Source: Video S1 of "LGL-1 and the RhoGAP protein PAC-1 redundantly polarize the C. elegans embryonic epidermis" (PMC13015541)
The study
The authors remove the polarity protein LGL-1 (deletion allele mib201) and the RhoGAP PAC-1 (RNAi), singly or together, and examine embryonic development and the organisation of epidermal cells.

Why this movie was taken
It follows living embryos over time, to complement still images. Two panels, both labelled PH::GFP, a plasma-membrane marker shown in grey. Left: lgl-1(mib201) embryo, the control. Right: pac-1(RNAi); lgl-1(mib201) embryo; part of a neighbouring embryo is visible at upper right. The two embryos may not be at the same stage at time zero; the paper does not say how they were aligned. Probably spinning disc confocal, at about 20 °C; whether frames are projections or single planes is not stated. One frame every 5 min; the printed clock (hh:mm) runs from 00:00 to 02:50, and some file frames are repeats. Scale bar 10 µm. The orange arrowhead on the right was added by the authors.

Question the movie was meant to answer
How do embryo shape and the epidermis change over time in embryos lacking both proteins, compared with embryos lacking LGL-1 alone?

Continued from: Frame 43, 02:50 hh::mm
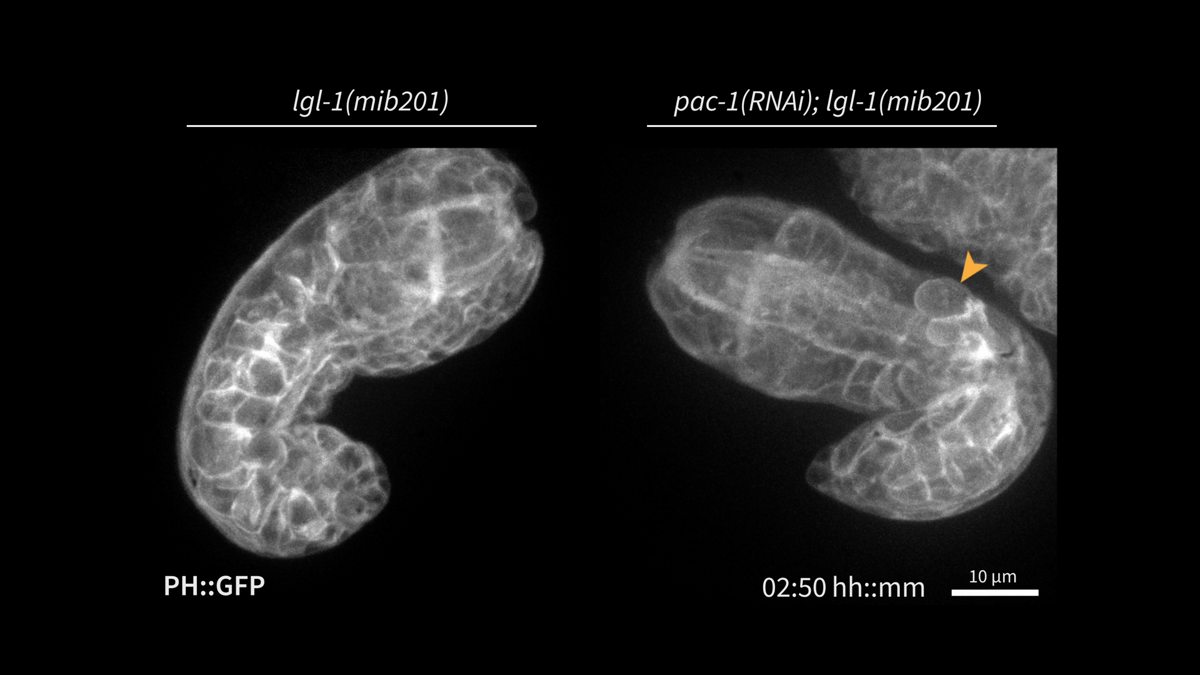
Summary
The epidermis must first seal around the *C. elegans* embryo, then hold together while actomyosin squeezes it into a worm shape. The lgl-1 embryo began as an ovoid of small, partly rounded cells and remodelled with little lengthening until about 00:45. From 00:50 to 01:15, elongated cells converged on a closing gap, most consistent with ventral enclosure, though neuroblast rosettes may contribute. A waist then deepened, and by 02:50 the embryo was curved, with a smooth dorsal surface. Some of that change reflects rolling.

The double-depleted embryo was already bent at 00:00. Its panel was held until about 01:10, so only the last 100 minutes show its development. It kept bending as its tail narrowed and curled forward, so force was still being generated and transmitted. Just ahead of the dorsal bend, a round body appeared in the dorsal layer by 02:15, became less distinct at 02:40, then reached about 6 µm across with a second lobe at 02:50. A second dome swelled at the crest of the bend from 02:15 to 02:40 and then smoothed out. The tail tip stopped advancing after 02:40. Cells are probably being squeezed outward through weakened epidermis, but PH::GFP shows neither junctions nor polarity.

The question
The movie answers this partly. Both embryos acquire a bent shape, but only the double-depleted one develops dorsal bulges, seen at 02:15–02:40 and, for the arrowed body, most clearly at 02:45–02:50. The lgl-1 control shows closure at 00:50–01:15 and smooth dorsal tissue at 02:35–02:50. This supports PAC-1 and LGL-1 together preserving epidermal integrity under tension. The study's other movies show gaps in DLG-1 junction lines in double-depleted embryos, a plausible cause that is not visible here. However, the control is younger and differently oriented, the held frames hide earlier double-depleted development, and there is one embryo per condition. Enclosure cannot be compared, later control failure cannot be excluded, and without pac-1(RNAi) alone, redundancy is not tested. Open rupture and permanent arrest are not shown.

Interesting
1. A weakly labelled cell or fold at the crest of the double-depleted embryo's bend forms a wedge by 02:05, then a smooth dome whose rear margin slides about 3 µm tailward from 02:15 to 02:25. It could be a dorsal epidermal cell that has lost lateral support, or a passive fold. Confidence is low. Image DLG-1 and HMR-1 there in volumes, with stage-matched controls.

2. A bright band crosses the head of the double-depleted embryo from about 01:20 and of the control from about 02:40, when rolling brings its head into side view. Dense neuronal membranes of the nerve ring, which starts to assemble between bean and comma stages (PMC5874040), could produce it, suggesting that internal head development continues despite epidermal failure. Confidence is moderate. Test with a pan-neuronal membrane marker and a pharyngeal marker.

3. A sphere nearly 3 µm across protrudes at the control's anterior edge from about 01:05, sits in a hollow at the head tip from 01:45, and a similar body lies by the mouth notch at 02:45–02:50. It could be a polar body, a shed cell or a corpse; whether it is one object throughout is uncertain. Confidence is low. Track it from early cleavage with histone and CED-1 reporters.

